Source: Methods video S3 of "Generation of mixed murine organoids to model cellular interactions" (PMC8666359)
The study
A protocol for growing two labelled populations of mouse small-intestine epithelial cells together, as 3D organoids or flat enteroid monolayers, so that interactions between wild-type and cancer cells can be followed over time.

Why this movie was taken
It is the example of live imaging of a mixed monolayer. Magenta: wild-type cells with membrane-bound tdTomato. Green: Apc-/- Kras G12D/WT Trp53 -/R172H cancer cells expressing Dendra2. A white signal is also visible in places; the paper does not explain it for this movie. Single panel, time-lapse microscopy (a confocal, preferably spinning-disk, is recommended). No drug treatment is mentioned. Imaging began once a full monolayer had formed, about three days after plating. The printed clock runs from 00:00 to 60:00, most likely hours:minutes; the unit is not printed. The protocol advises intervals of at most one hour. An arrow, where present, points to one wild-type cell. No scale bar is visible in the first and last frames.

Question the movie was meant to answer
How do individual wild-type and cancer cells behave (shape, position, number) over time when they share one monolayer?

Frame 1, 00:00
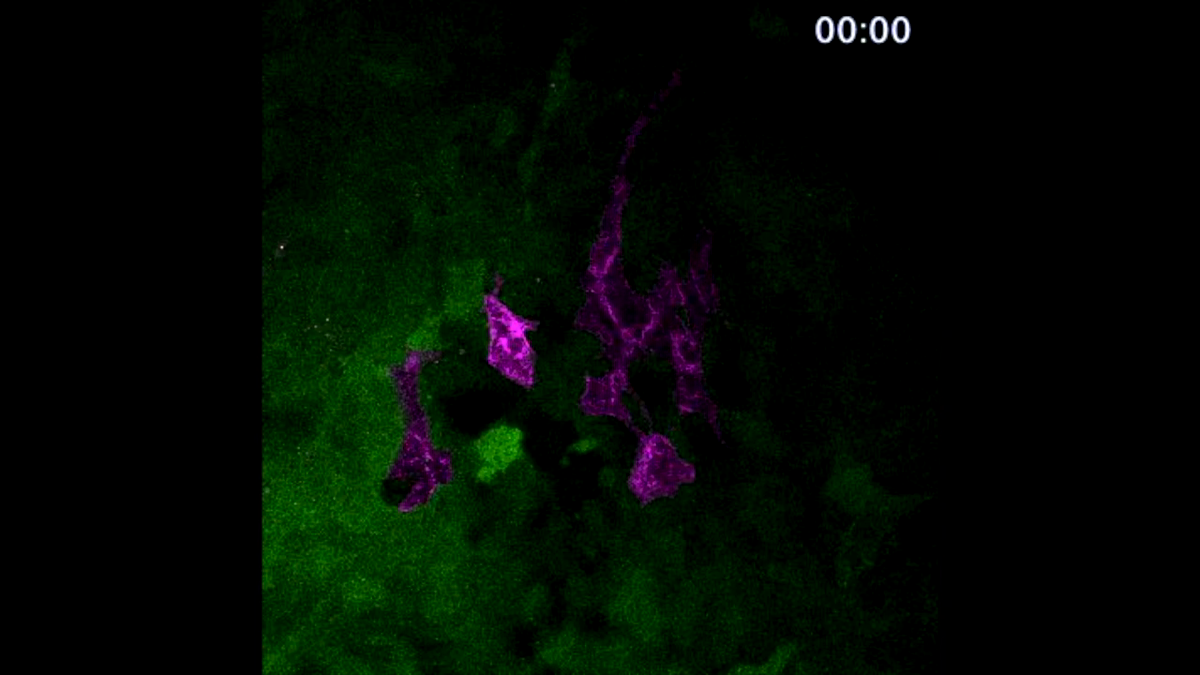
This is a flat sheet of mouse small-intestinal epithelium in which two populations share one surface. Intestinal epithelial cells normally stay joined by adherens and tight junctions, and the sheet renews itself by balancing Wnt-driven division against differentiation and the shedding of old cells. The cancer cells have lost Apc, which keeps Wnt signalling on; they also carry Kras G12D, which drives growth signalling, and mutant p53, which weakens the arrest and death checkpoints. In related mixed cultures, such cancer cells eliminate wild-type neighbours by cell competition; this movie can show whether wild-type cells here persist, move, divide or disappear.

At the start, wild-type cells are already a minority: membrane tdTomato marks one connected group, with bright lines where its cells abut, plus a few separate cells or small clusters among Dendra2-expressing cancer cells. Many are angular or stretched, and one sends a long, thin extension away from the group, unlike the compact polygons of a relaxed epithelium. They are probably spreading, migrating or being squeezed by neighbours; one frame cannot separate these. Dendra2 varies widely, with one cancer cell especially bright, so dark areas may hold dim or out-of-focus cells rather than gaps.

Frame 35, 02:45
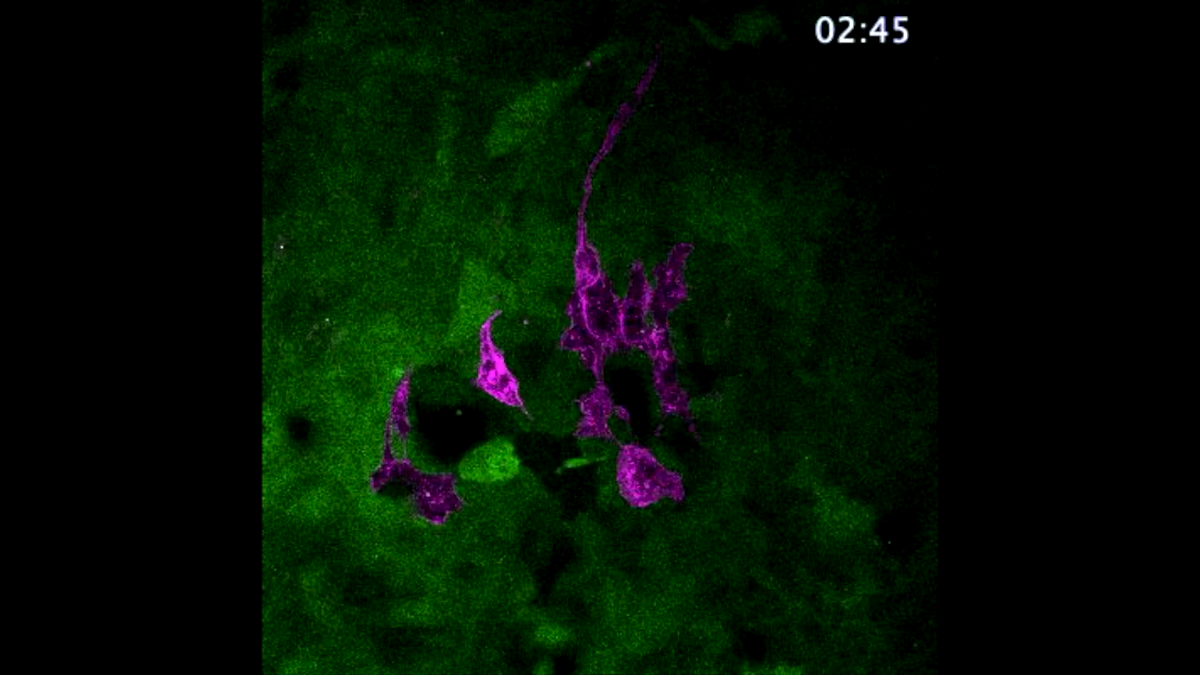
The wild-type cells are remodelling quickly while staying in the sheet: over less than three hours (if the clock is hours:minutes) none is lost and none visibly divides. The isolated cell changes from a broad diamond to a slim spindle with a curved tip and a fine tail. In the cluster beside it, the broad bridge between its two ends thins into fine strands, while the lower end spreads toward the bright cancer cell. The base of the group's long extension also narrows to a thread, leaving a thicker stretch farther out.

Local widening and thinning suggests actin-driven protrusion with actomyosin retraction, the strands being membrane left where adhesions hold. Pushing by cancer cells could also narrow them; the bright cancer cell itself changes shape but hardly moves. Dark spaces beside the wild-type cells become rounder, probably unlabelled or out-of-plane cells or real openings. Dendra2 brightens broadly, which may be focus rather than expression.

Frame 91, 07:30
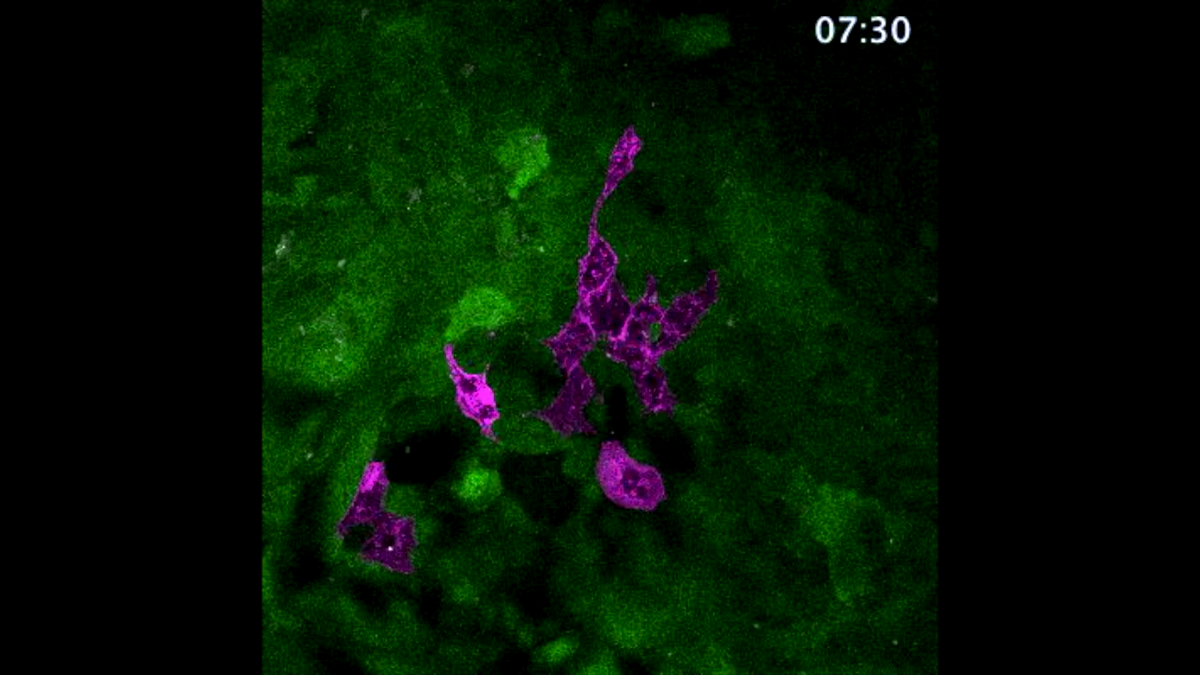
The wild-type cells are now mostly pulling in rather than reaching out, still with no clear loss or division. The long extension shortens steadily toward its group, and its far stretch thickens into a compact body on a thin thread. This may be a retracting protrusion, or a separate stretched cell whose rear, still attached to the group, is a tether.

The outlying cluster behaves similarly: its upper strands merge into one arm, which thins almost to breaking around 05:00, then shortens into a blunt tip rich in membrane tdTomato, as expected if membrane folds up during actomyosin retraction. The cluster also moves away from the bright cancer cell, so its earlier spread toward that cell did not last. It travels farther than the main group, so stage drift cannot explain this; crawling or being carried by moving neighbours could.

Below the group, the rounded wild-type cell loses its visible threads to the others after 06:30, probably a loss of adhesion, though it remains smooth-edged and intact.

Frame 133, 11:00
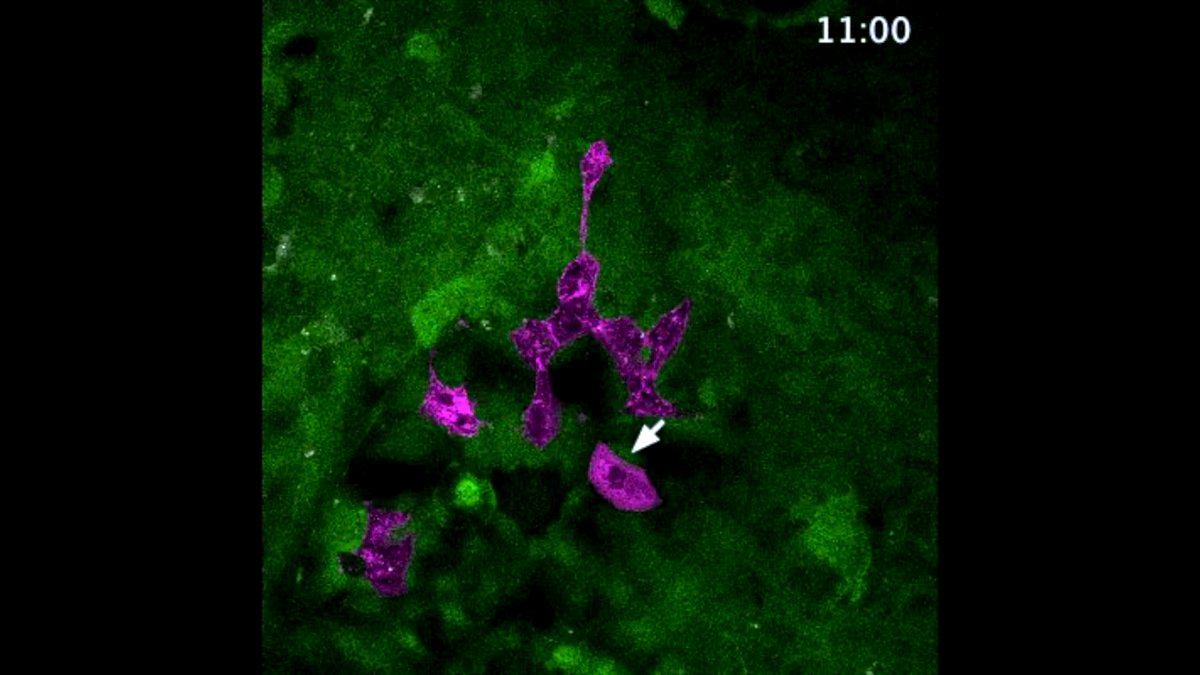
The wild-type group is losing broad contact between its own cells and becoming a chain held by narrow necks, yet no member is clearly lost or divides. The lower cell's broad foot draws into a drop on a stalk, and the dark space inside the group widens without visible Dendra2 filling it. Contraction against a few remaining adhesions would explain the necks, though dim or out-of-plane neighbours could also pull or push. A small Dendra2 pocket does sit enclosed between the right-hand wild-type cells, probably part of a cancer cell reaching in or lying above or below them.

The earlier steady shortening of the long extension has stalled: its tip rounds into a knob and its thread thins, but it stays about equally far from the group, suggesting the tip is still anchored. The isolated cell also compacts, leaving a tether toward the nearby cancer cell. The outlying cluster finishes drawing in its arm by about 09:15, then is notched where Dendra2 signal borders it, possibly by a pressing cancer cell.

The bright cancer cell that lay beside the outlying cluster from the start has rounded into a compact ball by 09:30 and lies in a dark halo partly bordered by a thin Dendra2 rim, so it is losing its attachments or being enclosed. The arrowed wild-type cell flattens on the side facing the group and becomes pointed, but keeps a smooth, intact outline with no blebbing or fragmentation.

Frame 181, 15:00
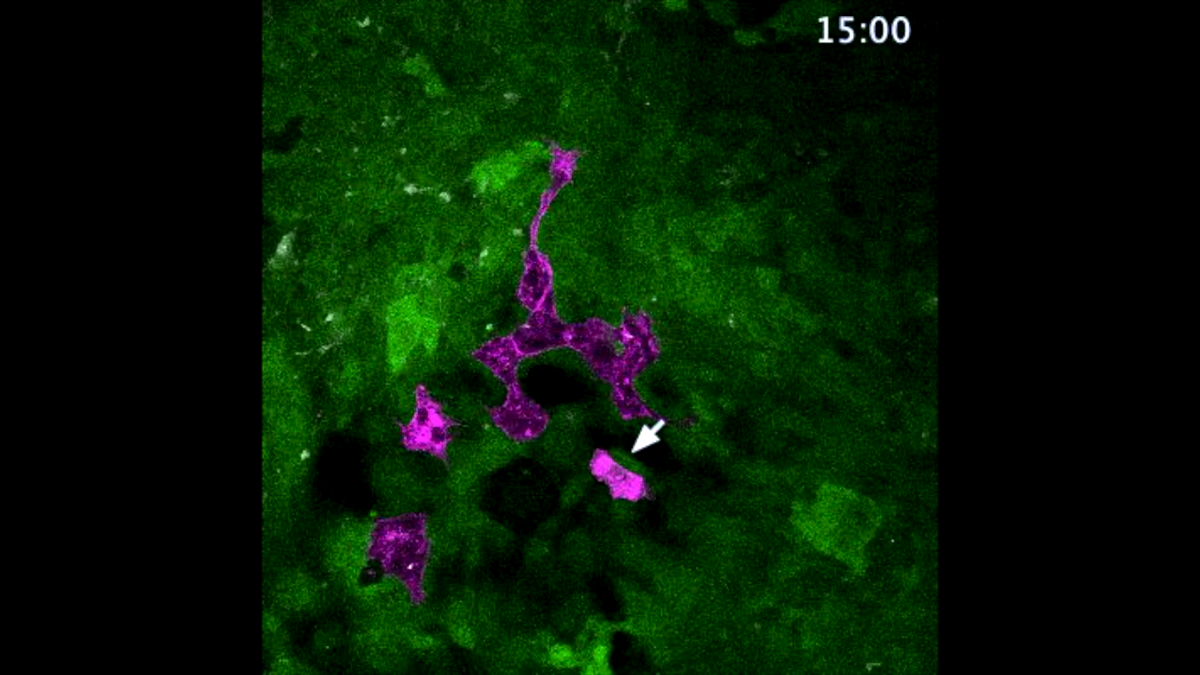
The arrowed wild-type cell is now shrinking quickly. A waist forms by 11:30 and deepens, but no second cell separates, so this is not a completed division. Its visible area falls by about a quarter between 14:15 and 14:45, its membrane tdTomato brightens and its dark nuclear area disappears; by 15:00 its edge is lumpy, with specks beside it. Actomyosin contraction or death-related shrinkage could do this, perhaps before extrusion, as could tilting out of the focal plane. It has not yet fallen apart, so death is not established.

The other wild-type cells survive and remodel. The isolated cell withdraws its tether by 13:00, then grows new spikes, showing that its protrusive machinery still works. The group shifts as a unit while the lower cell's stalk shortens and widens and its foot spreads, so the earlier move toward narrow necks has partly reversed.

Cancer cells are also motile: another bright one, beside the isolated cell, forms a fringed edge and advances toward it. The first bright cancer cell, already a ball inside its Dendra2-rimmed halo, is lost. At 14:30 its signal turns angular as the halo closes, and by 14:45 only a small dim patch is left. So abrupt an end suggests lysis with escape of its Dendra2, or ejection from the focal plane. Losses here are therefore not confined to wild-type cells.

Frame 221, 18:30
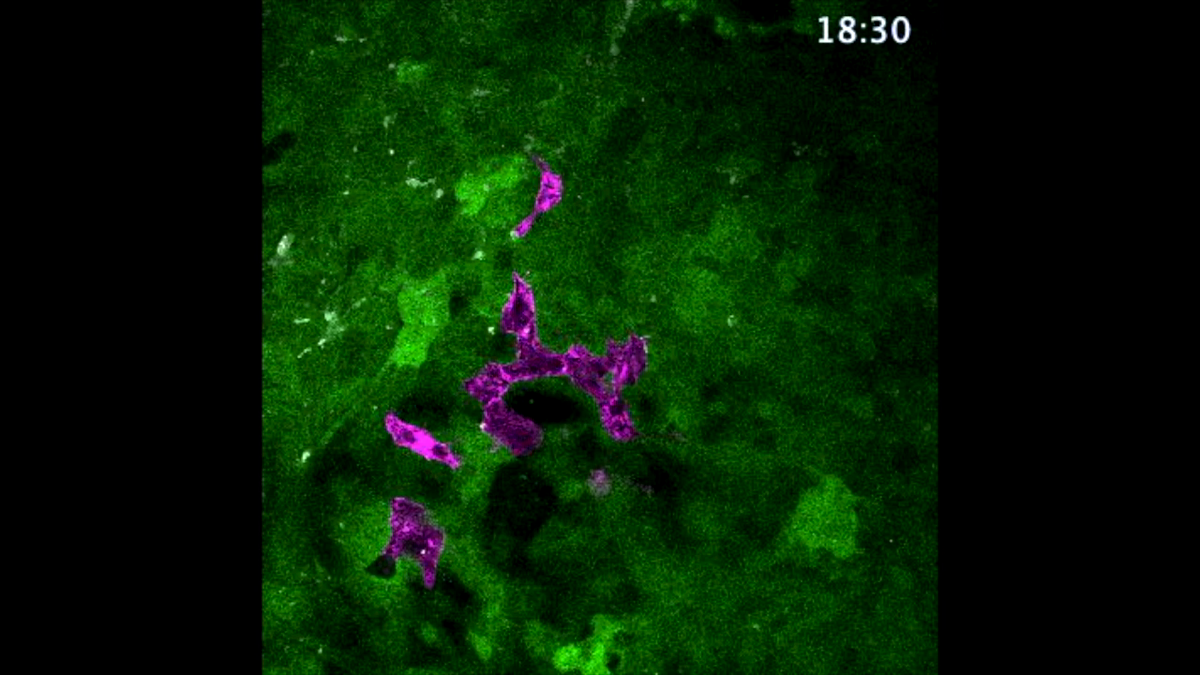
The arrowed wild-type cell is lost as an intact cell, most likely by death. By 15:30 it is ragged and much smaller, and by 16:30 only a small, faint, round remnant is left, persisting to 18:30 with specks beside it. Rapid collapse followed by a stable residue fits apoptosis with fragmentation, perhaps with extrusion of the rest out of the focal plane. Tilting alone now seems unlikely. The white signal mixed into the remnant may mark dying material, but is unexplained here. Cancer cells might have triggered the death, but no attack or engulfment is visible.

The long thread breaks between 17:15 and 17:45 and its ends draw apart, as expected of a tether under tension. The freed part remains an intact, remodelling spindle, supporting a separate wild-type cell rather than a protrusion.

The group compacts around its narrowing dark space, while the isolated cell loses its spikes and elongates. The nearby bright cancer cell extends a long process by 16:00, then largely withdraws it, so its advance was brief.

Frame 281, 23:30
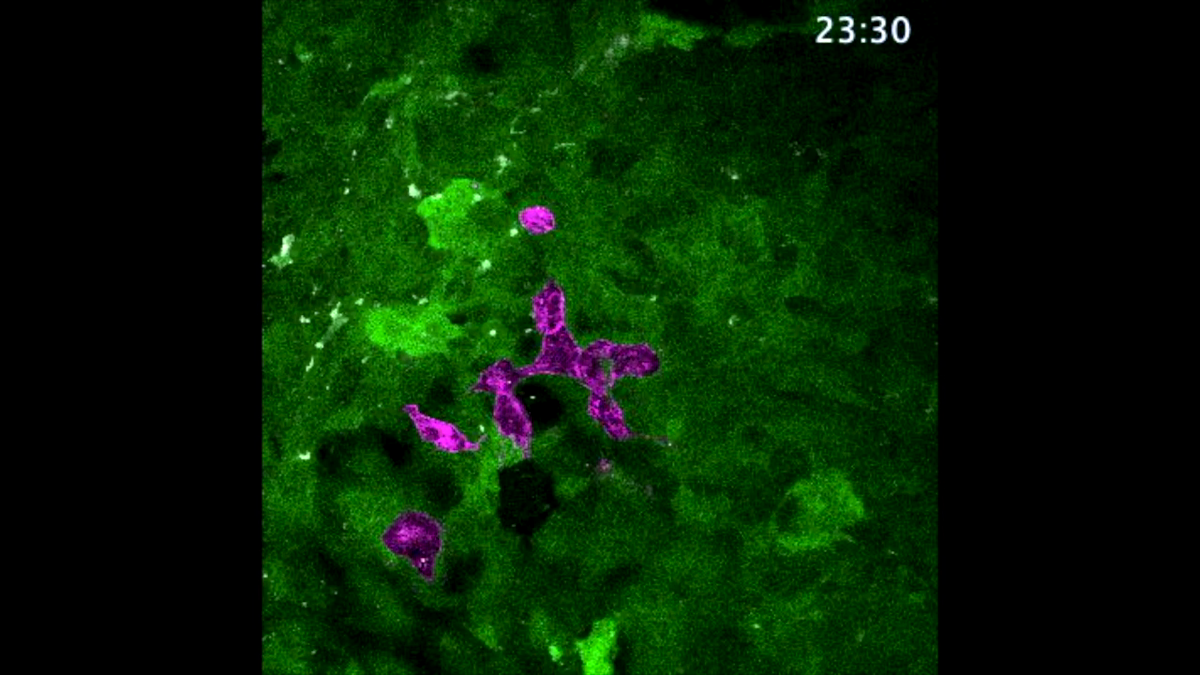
The freed wild-type cell is losing its attachments and rounding up. It withdraws the foot facing the group by about 20:15, then thins and shortens its opposite thread, and by 23:30 it is a small, smooth oval bright with membrane tdTomato. Its membrane has probably folded into a smaller outline as adhesions let go. This could precede extrusion or death, or be mitotic rounding, but it is still intact and undivided. The arrowed cell's remnant meanwhile keeps dwindling, as expected of debris being cleared or dispersed.

The other wild-type cells persist, but they are getting smaller: the area covered by intact wild-type cells falls by about 15% from 18:30 to 23:30 without the loss of any separate one. The outlying cluster pulls in its arms to form a compact body with a short tail, so it may be a single cell. The group stays joined: its lower cell narrows and keeps fine threads at its foot, while its dark space and the larger one below shrink, consistent with cells closing in around them.

The bright cancer cell beside the isolated cell loses its long process, spreads a ruffled edge by 21:00, then elongates in a new direction, so it is actively reorienting rather than passively packed.

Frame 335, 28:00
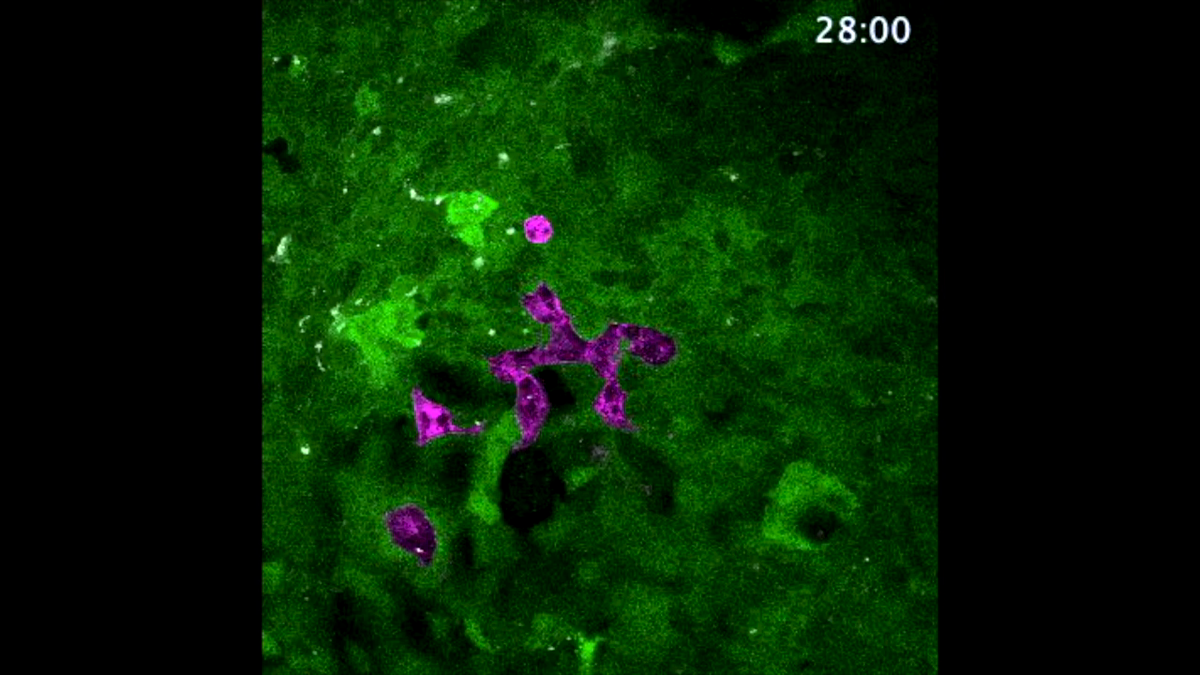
The freed wild-type cell completes its rounding. It is still slightly pointed at 24:15, but by 28:00 it is a smooth, compact sphere with small dark inclusions. If the clock is hours, mitotic rounding is now less likely, because it has stayed small and undivided for over four hours. Loss of adhesion, perhaps before extrusion or death, fits better, though its membrane is intact and it has not fragmented.

The isolated cell does the opposite: its spindle becomes a three-cornered body by 25:45, with a process toward the group, probably from new adhesions pulling on it. The outlying cell draws in its tail. The group holds together while one foot loses its long thread after 26:30. No other wild-type cell is lost.

The dark space below the group enlarges again, so its earlier shrinkage was not steady closure. A dark cavity also opens within or beside a distant cancer cell, possibly a vacuole or an unlabelled neighbour. Both bright cancer cells near the wild-type cells keep changing shape.

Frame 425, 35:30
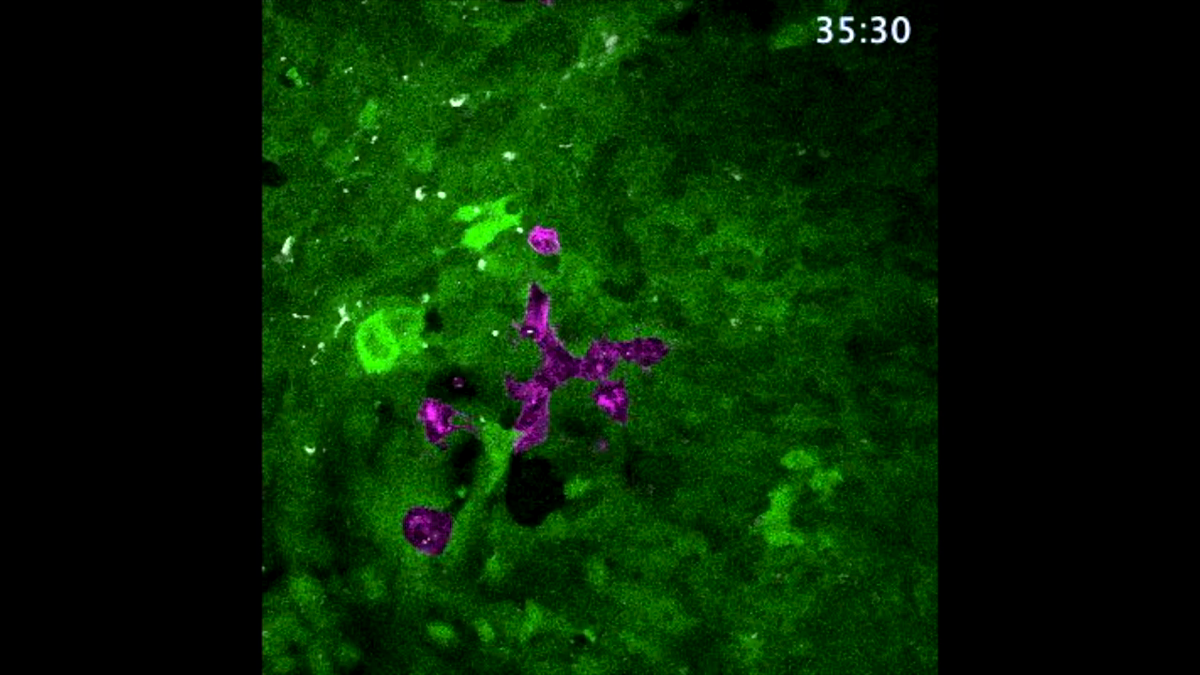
The freed wild-type cell does not go on to die here. It loses its spherical outline from 29:15 and by 31:45 is angular, with a bright membrane tdTomato rim, and it stays intact to 35:30. Renewed adhesion or cortical pulling would explain this, as could squeezing by neighbours; the earlier suggestion of impending death is weakened.

The group is rearranging its contacts. Its lower cell broadens its join to the others as the dark space inside closes, while the lower-side cell's neck thins until no link is visible by 35:30. The upper arm lengthens toward the freed cell after 33:00, probably by protrusion. The isolated cell splits its process into fine strands, and the outlying cell loses its point and becomes rounder. Apart from the freed cell, all of them are also shrinking: since 28:00 the group covers about 14% less area and the isolated cell nearly 30% less, though neither has visibly lost a whole cell.

A small tdTomato body appears beside the isolated cell by 29:15 and persists, perhaps shed membrane or debris.

Cancer cells are not uniformly stable: one becomes a compact ring around a dim centre, probably its nucleus, while the distant cell with the cavity breaks into separate patches after 33:00, through fragmentation, retraction or loss of focus.

